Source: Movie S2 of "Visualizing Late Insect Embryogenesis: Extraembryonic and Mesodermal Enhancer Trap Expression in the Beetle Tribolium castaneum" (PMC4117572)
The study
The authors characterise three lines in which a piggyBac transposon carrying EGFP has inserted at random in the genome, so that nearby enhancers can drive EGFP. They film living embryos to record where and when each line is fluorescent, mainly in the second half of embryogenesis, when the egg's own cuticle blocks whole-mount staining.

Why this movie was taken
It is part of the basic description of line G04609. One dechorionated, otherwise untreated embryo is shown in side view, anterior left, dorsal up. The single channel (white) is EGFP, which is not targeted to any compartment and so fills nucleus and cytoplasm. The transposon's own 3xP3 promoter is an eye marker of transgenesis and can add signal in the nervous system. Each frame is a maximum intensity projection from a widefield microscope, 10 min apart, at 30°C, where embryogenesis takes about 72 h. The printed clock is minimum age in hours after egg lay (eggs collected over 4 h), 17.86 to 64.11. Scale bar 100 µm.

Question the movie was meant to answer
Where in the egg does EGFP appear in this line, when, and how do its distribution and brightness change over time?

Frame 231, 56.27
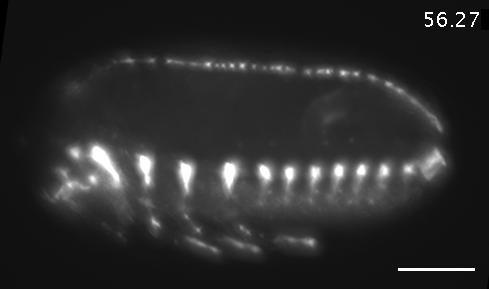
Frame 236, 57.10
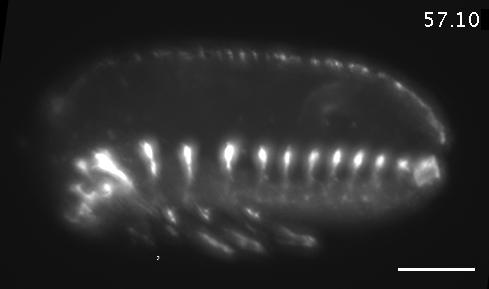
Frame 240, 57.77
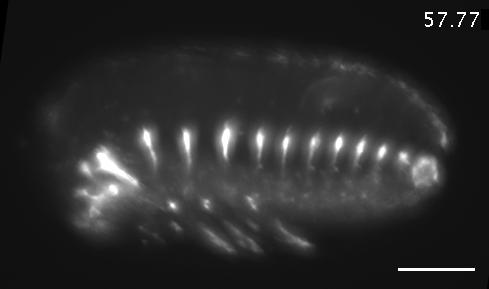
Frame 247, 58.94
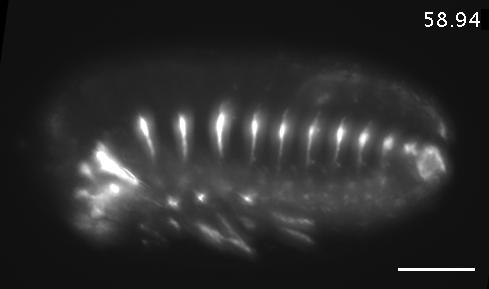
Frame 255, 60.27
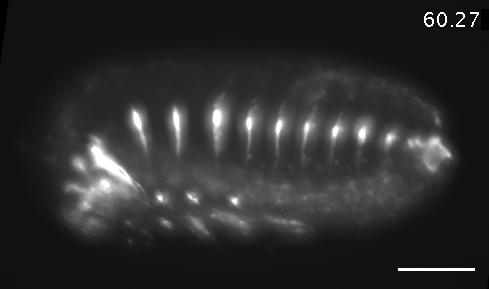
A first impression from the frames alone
The heart-like row loses its signal soon after reaching the back, although the dorsal midline should still be visible edge-on. Seen: the row is crisp and single-file at 56.27 h, becomes short transverse streaks at 57.10 h, a smeared granular band by 57.43-57.77 h, and little more than a faint posterior arc by about 59-60 h. The loss runs from front to rear. Segmental clusters, head and tail stay bright. Established: in a true side view a dorsal heart lies on the dorsal outline, and EGFP is long-lived, so stopping transcription alone should not remove it within 1-3 h. Inference: the embryo rolls so that the midline leaves the focal volume, or the cells sink beneath epidermis or yolk, or they truly lose EGFP (selective degradation or cell loss). The notes list the first two without stressing how odd the disappearance is. The transverse streaks could be cells elongating toward the midline as they meet the opposite row.

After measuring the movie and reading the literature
Heart cells probably slip behind the embryo's edge
In the one beetle embryo filmed, the glowing heart row fades from view within about two hours of reaching the back, probably because it turns out of sight at the edge as the body wall closes, since other embryos of the line still show a glowing heart later.

First, what is missing: this embryo has no z-stack or dorsal view here, so nobody can see where its heart row goes, and my one indirect test of the preferred cause was inconclusive. What follows concerns one embryo.

As the beetle embryo closes its back, two rows of heart precursors move up the flanks and meet at the dorsal midline. In this side view the near row reaches the dorsal outline at about 56.3 h and then fades. The fade is real: 11 of 12 stretches of the outline keep 17% or less of their earlier prominence by 58.3 h, and one, the rear end, keeps it all. Front stretches tend to go first, but that trend is weak. Background is steady and total brightness rises, so bleaching or rescaling is not the cause.

The first reader suggested a roll, sinking, or true loss. A large roll is not well supported. All 9 tracked muscle clusters climb 33-55 pixels between 56.3 and 60.3 h, which alone would look like a roll. But ventral texture of the same trunk shifts only 5-6 pixels and then stops, and the 3 of 4 ventral spots I could follow shift 3-9 pixels. The clusters' ventral processes lengthen meanwhile. The flank is stretching dorsally, as closure requires; a small roll remains possible, including a 2-3 pixel jump at 57.1 h.

The row stops rising at the outline while its flank continues. I infer that it is carried over the visible edge, behind yolk, in an embryo tilted slightly ventral side toward the lens. Extrapolation agrees at the 3 front positions of 6; at the 3 rear positions it places the row at or short of the edge. There, the row may simply be too edge-on to resolve. Also against crossing, one fixed embryo with clusters equally high shows a faint, broken heart row on its outline.

True loss of EGFP is unlikely but not excluded for this embryo. The paper says heart expression persists in the larva. Its figures show heart signal in 4 of 4 later embryos, an arrowed heart in 1 of 4 larvae, and two further post-closure embryos. Fig 4B4 stops at 57.0 h, just as the fade begins. A later paper found moderate rotation during dorsal closure in only 4%. Movie S1 has no heart label, so the fade could not be tested for repetition.

Verdict: a genuine disappearance from view, most likely viewing geometry (about 88%, cause inferred). The practical lesson is not to measure heart brightness from this projection after about 57 h.

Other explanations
(1) Whole-body roll as main cause, about 15% (included above). For: cluster rise alone would equal 17-36 degrees by frame 255 depending on position and radius, and a synchronous 2-3 px shift occurs at frame 236, at the half-loss. Against: ventral landmarks nearly still. Caveat: the matcher gave clusters -31 px in total, less than their centroid rise, so it underestimates motion somewhat. (2) Edge-on blur on the limb without crossing, about 18% (included above): fits the rear positions in a check and faint Fig 5B1'. (3) True loss of EGFP or cells, about 5%: the text says heart expression persists in the hatched larva; heart signal is visible in 4 of 4 embryos in Fig 4C2 (stage not given to the hour), arrowed in 1 of 4 larvae in C3, and present in 1 post-closure embryo in Fig 5B1' and 1 in 6E. Not excluded for this embryo. (4) Sinking or covering by tissue, about 4%: the depths marked in Fig 6 are 21 um before and 15 um after closure, one plane each. (5) Focus, stack range, bleaching or scaling alone, about 3%: brightness steady, near side sharp. Together (3)-(5) make 12%. The streaks may be cells seen obliquely or the opposite row arriving; undecided.

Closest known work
Nearest: PMC4117572 (opened, source), same line and movie, heart EGFP reported as persistent; the fade in Movie S2 is not discussed in what I read. PMC4786423 (opened): longitudinal rotation scored from time-lapse sets including G04609; no counterpart of early rotation in later development (n = 118), and moderate rotation during dorsal closure in 4%. It makes a large late roll uncommon and does not address heart visibility. PMC3828757 (opened): Tribolium dorsal closure with the cardioblast row as landmark; cardioblasts look less apparent in a thinner confocal stack. PMC2779179: search hit only. Left as new: only a timing note and caution for this one movie, no new biology.

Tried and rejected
I first read the cluster rise as a 25-30 degree roll; ventral landmarks that move 5-6 px and then stop led me to flank sliding. Predicting the row's position from its flank was inconclusive: at or past the limb at 3 of 6 positions, at or short of it at 3 of 6. Correlation of remaining crest with local cluster rise was unstable (rho -0.23 to -0.67, n = 9) and is not used. Far-side clusters on the ventral outline: only unidentifiable late spots. The second hind leg at frame 243 is not used as proof of roll, since legs move independently.

